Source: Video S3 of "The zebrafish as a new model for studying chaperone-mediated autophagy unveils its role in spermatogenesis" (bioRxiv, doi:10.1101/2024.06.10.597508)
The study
The authors build zebrafish tools to follow chaperone-mediated autophagy (CMA), a lysosomal route for degrading selected proteins. They also make fish lacking Lamp2a, a protein required for CMA, and compare their testes and sperm with those of wild-type fish.

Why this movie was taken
It is one of a pair (S3 wild type, S4 Lamp2a knockout) from computer-assisted sperm analysis (CASA). The file is captioned Video S3, so wild type, but no genotype is printed in the frames, so this rests on the caption alone. Sperm were aspirated from adult males, diluted in HBSS, kept on ice, and recorded with an IVOS II system. Single panel; no fluorescent marker. Tracks are drawn by the software: blue (looks cyan here) = rapid-swimming, green = medium-swimming, pink (looks magenta) = spinning on themselves, red = static. Yellow marks and the blue frame are not explained in the legend. The Hamilton Thorne logo is a software overlay. 20 frames; frame interval and scale not given.

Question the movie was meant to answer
How do the sperm in this sample move, and how are they distributed among the motility classes?

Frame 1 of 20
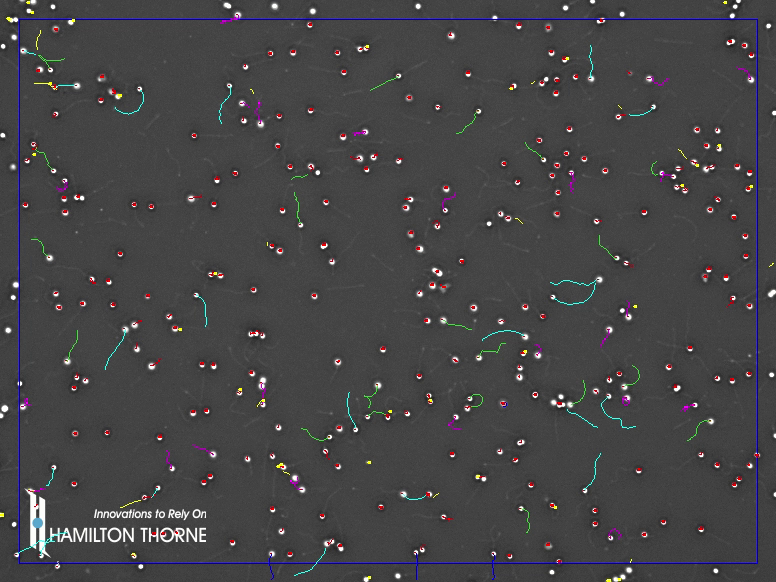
The system is a suspension of zebrafish sperm, each with a compact, round head, a short mitochondria-bearing midpiece and one long flagellum. Dynein motors, fuelled by ATP, slide the axoneme's microtubules to bend the tail and drive the cell. In zebrafish, sperm are known to stay quiescent at seminal osmolality and to start swimming when osmolality falls on entering fresh water, then to tire within minutes at most. They have no acrosome and must reach the egg's micropyle quickly. The recording tests how well this motor works in sperm captioned as wild type, as a reference for fish lacking Lamp2a.

The population is strongly mixed. About three-quarters of the classified heads are scored static, while a minority are rapid, medium or spinning, scattered among them, so at least some sperm have working flagella. Rapid cells have long, smooth, often arced paths of about six head widths, probably reflecting an asymmetric beat or swimming near a surface. Spinning cells have shorter paths, typically under three head widths: a few are rings or knots, but many are open arcs, so the class seems to hold slow or strongly curving swimmers too. Faint filaments beside some heads are probably flagella. The tracks are already drawn out, so they summarise movement beyond this instant. Static cells could be unactivated, exhausted, damaged or dead; the still frame cannot separate these. HBSS could itself hold sperm quiescent: in other work zebrafish sperm were stored in it at 300 mosmol/kg and activated by adding water to halve the osmolality [PMC5854595].

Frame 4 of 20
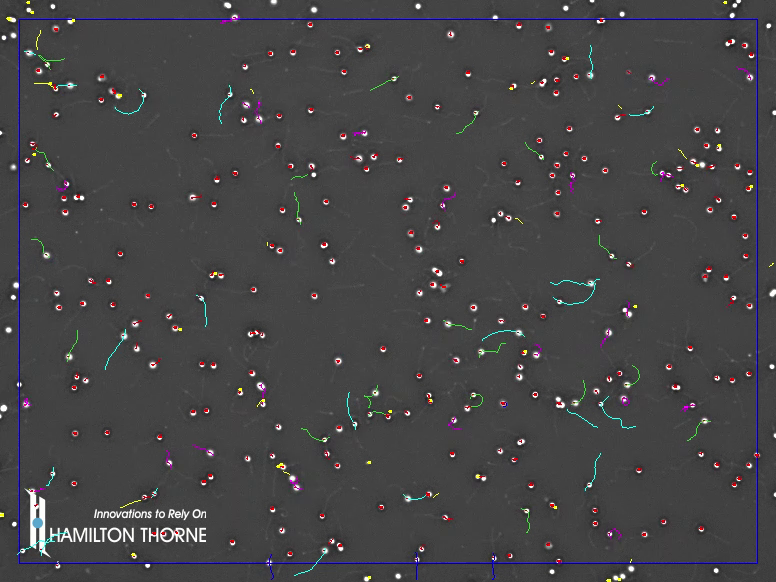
The motile sperm are swimming under their own power. Rapid cells advance about one head width along their arcs, medium cells about four-fifths of that, and spinning cells about half. Neighbours travel in different, even opposing, directions past static heads that typically shift only about a tenth of a head width, so bulk flow cannot explain the movement. Dynein-driven flagellar bending is the likely engine, although individual beats are not resolved here.

Most tracked heads start near one end of their drawn path and travel along it, confirming that the track records a longer trajectory, with its class assigned in advance. A fixed label therefore cannot reveal a cell tiring or activating. Labelling is also incomplete: several heads with no class swim too, including one that crosses open space toward a static pair and another that leaves the head it was touching for a second neighbour. Spinning cells mostly move one way over this interval, which is too short to show a full turn.

Swimming and static sperm share the same medium, so it is not holding every cell quiescent. Incomplete activation remains possible for the static majority, as do ATP depletion, damage, death or sticking to the chamber.

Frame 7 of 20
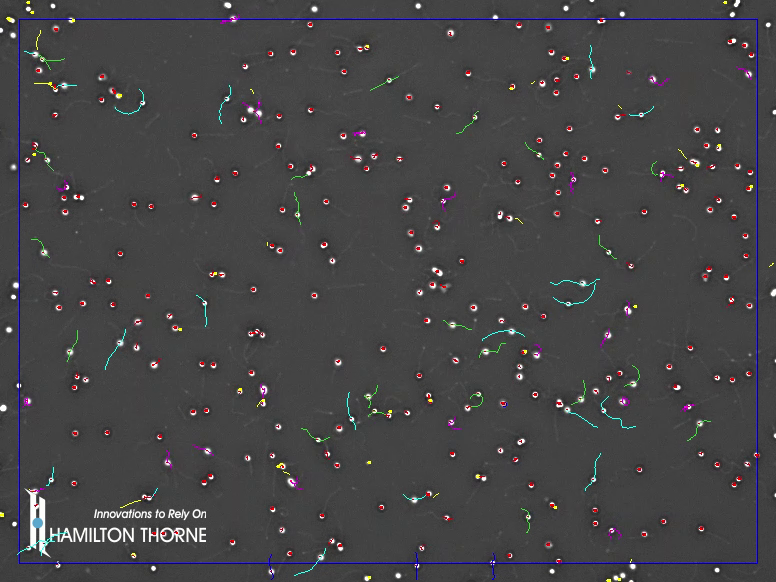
The motile sperm keep swimming at a steady pace, so their flagella are still delivering thrust without visible fatigue. Rapid cells again advance about one head width and many medium cells somewhat less, a modest gap that probably reflects a continuum of beat strength or frequency cut by the software's thresholds.

Two rapid sperm with nearly touching paths swim in opposite directions, one along a tight arc. Another rapid cell, in contact with a static cluster at the last note, pulls clear of it, so close contact with immotile neighbours does not necessarily trap a working sperm. At the edge of the analysis field two more sperm swim side by side across the border at roughly the medium cells' pace; their tracks belong to no class in the legend, so they were probably left uncounted.

Spinning cells again gain about half a head width, and most carry on in the direction they were already going, although a few turn. Many are therefore slow swimmers at this stage rather than cells turning on the spot, with tails that beat weakly or convert little of their force into progress. Most static heads hold position, but at least one wobbles by a fraction of a head width. That could be a feeble beat or passive jostling, so "static" need not mean dead.

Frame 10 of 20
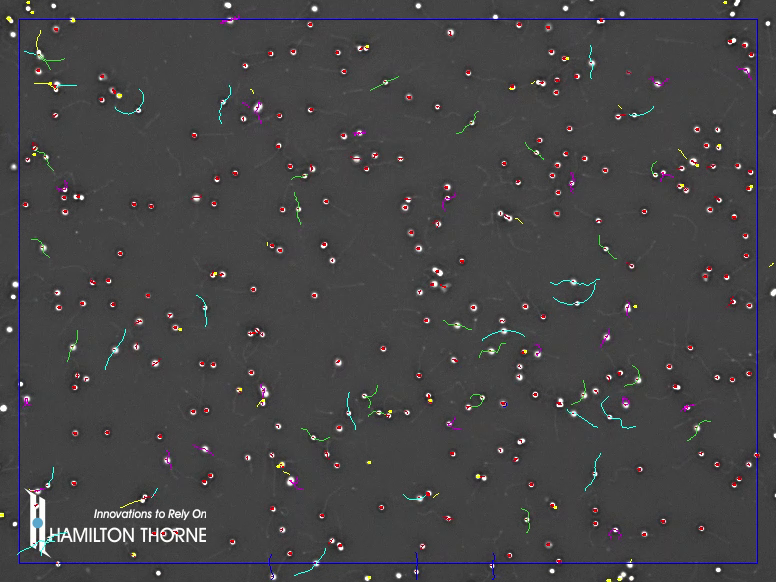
The motile sperm hold their pace and paths, so their ATP supply and axonemes still sustain thrust. Rapid cells again gain roughly one head width, and the two opposing neighbours carry on past each other with no sign of mutual steering.

The clearest new evidence comes from encounters. Two sperm that had merged into one body at the last note, both on spinning tracks beforehand, have come apart. The one that leaves keeps the heading of the cell that swam in, so it has probably crossed its partner without stopping, yet it now carries a medium label. Contact therefore neither traps a working flagellum nor leaves the class labels reliable. Elsewhere, a spinning sperm and the head beside it close their gap until they appear as one bright body. They may be sticking together or simply passing at different depths; whether they separate would help distinguish these.

One medium sperm follows a tight, nearly closed loop, converting steady propulsion into little net travel. A strongly asymmetric tail beat would explain this, placing it functionally between straight swimmers and spinners. Most static heads stay put, and none visibly begins to swim.

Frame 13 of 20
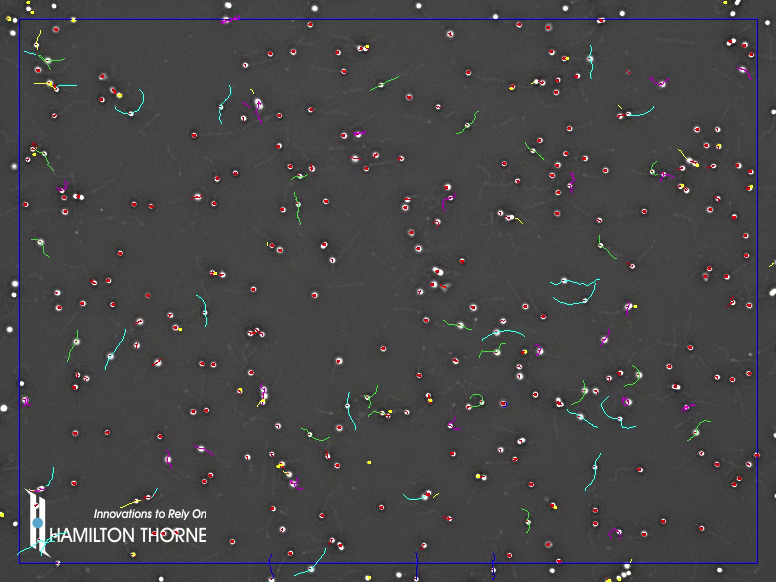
The motile sperm still swim at much the same pace, and several encounters now resolve without trapping them. Near the edge of the field, a rapid and a medium sperm that overlapped at the last note separate, one going upward and the other on across the field, each roughly keeping its approach heading. Elsewhere, a rapid sperm that had reached a static head moves on beyond it. A spinning sperm that formed one bright body with a neighbour is again visible as two heads. These separations favour transient crossing, probably at slightly different depths, over durable sticking, although other close pairs remain unresolved.

The software does not follow cells well through these crossings. At the field edge, the cell on the rapid sperm's heading leaves on the medium track, and the one on the medium sperm's heading leaves on a track outside the legend. Such unclassified tracks therefore probably mark working sperm whose tracking was interrupted, and a class label can pass from one cell to another.

Two rapid sperm each close on a static head until they appear to touch, offering further tests of adhesion. The looping cell keeps turning, consistent with a sustained asymmetric beat. Most static heads hold position, with no sign of late activation.

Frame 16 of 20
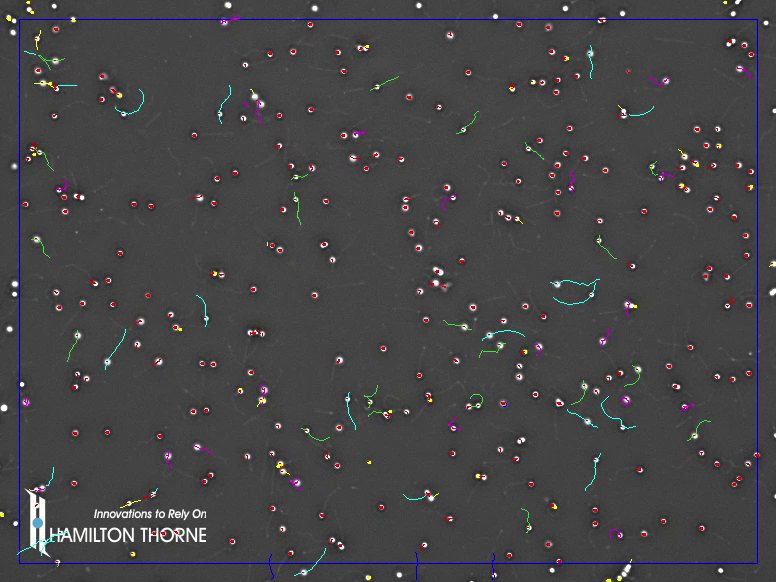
The motile sperm keep swimming at their earlier pace, about one head width for rapid cells, so flagellar output shows no decline. Contacts continue to resolve. A sperm hidden against a static head emerges as a distinct cell and moves off, and a spinning sperm that formed one bright body with a neighbour now appears as two heads. Of the two rapid sperm that touched static heads, one has probably passed, since a head now lies on the far side in line with its path. The other has swung round its partner's flank and now points away at an angle, so contact can redirect a swimmer without stopping it. Identities are uncertain during overlap. Unclassified tracks accompany these encounters, strengthening the guess that they mark interrupted tracking rather than another swimming behaviour.

The static head in that second contact shifts by over half a head width, toward the side the swimmer came from, while static heads elsewhere hold still. The passing sperm has probably pushed or dragged it, by touch or by the flow from its tail, although a weak beat of its own is not excluded. Static cells can therefore move passively, and a shift alone does not show flagellar activity. Most still show no movement. The looping cell continues around its tight arc, consistent with a persistently asymmetric beat.

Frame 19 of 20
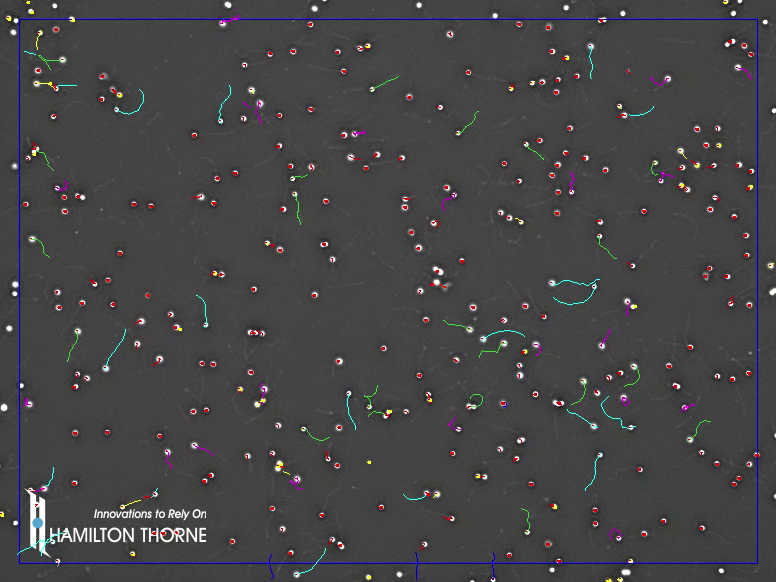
The motile sperm still swim without measurable slowing, rapid cells again gaining close to one head width, so flagellar output holds to nearly the end of the clip. This does not rule out the fatigue zebrafish sperm are known to show. The frame interval is unknown, but zebrafish sperm have been recorded on a similar system at 60 frames per second for half a second [PMC8467055], so twenty frames may span well under a second.

Encounters continue to resolve. Beside a static head, the sperm continuing from a rapid track now stands clear on the far side, strengthening the earlier inference that it passed rather than stuck. The rapid cell that swung round another static head also pulls away. Two other sperm on unclassified tracks draw away from spinning neighbours. The two opposing rapid swimmers carry on, one curving close to where the other's path began, with no visible interaction.

One spinner has now come full circle, riding a counterclockwise ring little more than a head width across. Its tail works but all its thrust goes into turning, as a strongly asymmetric beat or a tethered tail would produce. The looping medium sperm, meanwhile, closes on a static head until they touch. This fits its curved course meeting an obstacle; attraction need not be invoked. Most static cells remain still with no late activation. The sample therefore combines a functional minority with a large static class of undetermined cause.

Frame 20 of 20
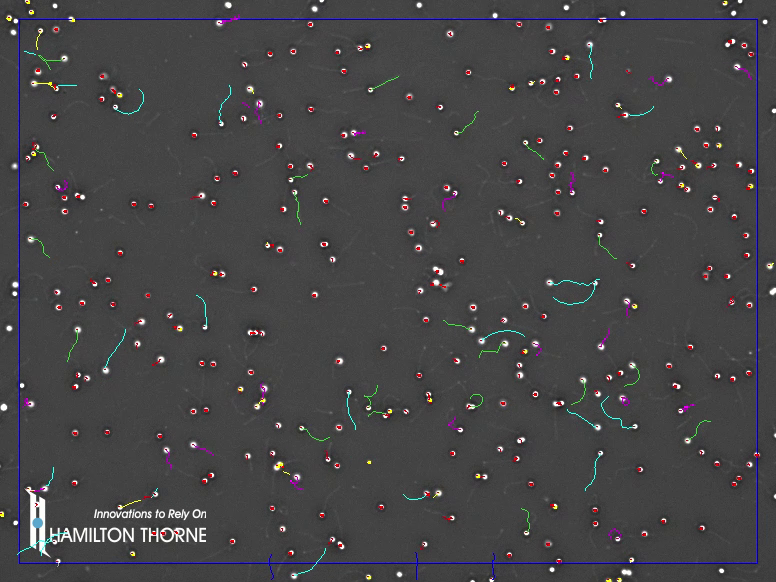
The motile sperm are still swimming at their earlier rate when the clip ends. Rapid cells gain about a third to a half of a head width in this single frame step, consistent with the full head width seen over three, so flagellar output shows no sign of failing.

The looping sperm now overlaps the static head it was approaching; whether it passes or sticks remains open. One of the opposing rapid swimmers curves onto the start of its neighbour's path, long after that cell left, so they share space without colliding.

The spinner that has been circling shifts its head about as far as the rapid cells do. Its tail is evidently active, so in this cell poor directionality, probably from an asymmetric beat or tethering, explains the lack of progress better than weak thrust. Most other spinners move less than rapid cells, so weak thrust may still limit them.

Most static heads stay still, and none starts swimming. The sample is thus a vigorous minority within a largely immotile population; any effect of Lamp2a needs the knockout recording and replicate males.

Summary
Zebrafish sperm swim when axonemal dynein, fuelled by ATP, bends the flagellum; beat symmetry helps decide whether thrust becomes progress or turning. From frame 1 the population is mixed: about three-quarters of classified heads are scored static, while rapid, medium and spinning cells are scattered among them. Between frames 1 and 20, rapid cells travel several head widths along straight or arced paths, at about one head width per three frames, without visible slowing. Medium cells cover about three-quarters of that. Spinners average about half: one completes a full circle little more than a head width across by frame 19, but many creep slowly in one general direction.

Neighbours swim in opposing directions past static heads, so they are self-propelled rather than drifting; static heads share only a slow drift of about half a head width over the whole clip. Close contacts mostly resolve: several overlapping pairs separate by frames 13 and 16, and two rapid cells that touch static heads at frame 13 are clear of them by frame 19, one in line with its path and one deflected. A looping medium cell ends overlapping a static head, outcome unknown. No static cell visibly starts vigorous swimming. Absolute times and speeds are unavailable because frame interval and scale are not given; comparable zebrafish recordings ran at 60 frames per second [PMC8467055], so the clip may last well under a second and cannot test fatigue.

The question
The movie answers it partly. By count of the drawn tracks, about twenty cells each are rapid and medium, about twenty-five are spinning, and about two hundred are static. Frame 1 shows this distribution; frames 1, 7, 13 and 20 show the movement behind the labels. The counts are approximate, because tracks break or change hands when sperm cross: some swimmers are unlabelled or on tracks outside the legend, two that cross the field border are probably excluded, and some labels pass to another cell. Classes are fixed in advance, so they cannot show cells changing state. The movie cannot say why cells are static. The companion knockout clip, counted the same way, has about one rapid, four medium, ten spinning and over 180 static cells, which agrees with poorer motility without Lamp2a. But one field per genotype, with genotype resting on captions, cannot establish a wild-type norm or a Lamp2a effect.

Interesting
1. Some "static" sperm creep. A few static-labelled heads move about one and a half to two head widths between frames 1 and 20, steadily and in different directions, while most neighbours barely move. They may have feeble flagellar beats, so the class may mix weak and dead cells. Moderately sure; at least one other static head moves while a rapid sperm passes it, so pushing also happens. Test with high-speed tail imaging, viability dye and ATP measurement.

2. Curved swimmers turn both ways. Some rapid and medium cells arc clockwise, others counterclockwise. Each may have its own beat asymmetry, or they may swim near opposite chamber surfaces. Sure of the turning, unsure of the cause. Test by tracking in depth while imaging flagellar waveform.

3. "Spinning" is not one behaviour. One spinner circles with steps at least as long as a rapid cell's in the last frame, so its tail is strong but badly directed; several others advance slowly along open paths, and some spinning tracks join two crossing cells. Asymmetric beating, weak beating, tail damage or tethering could each contribute. Sure of the mixture, unsure of the mechanisms. Test with non-stick chambers, waveform analysis and altered calcium; releasing caged calcium in zebrafish sperm is reported to give highly asymmetric beats and curved paths [PMC11178939].

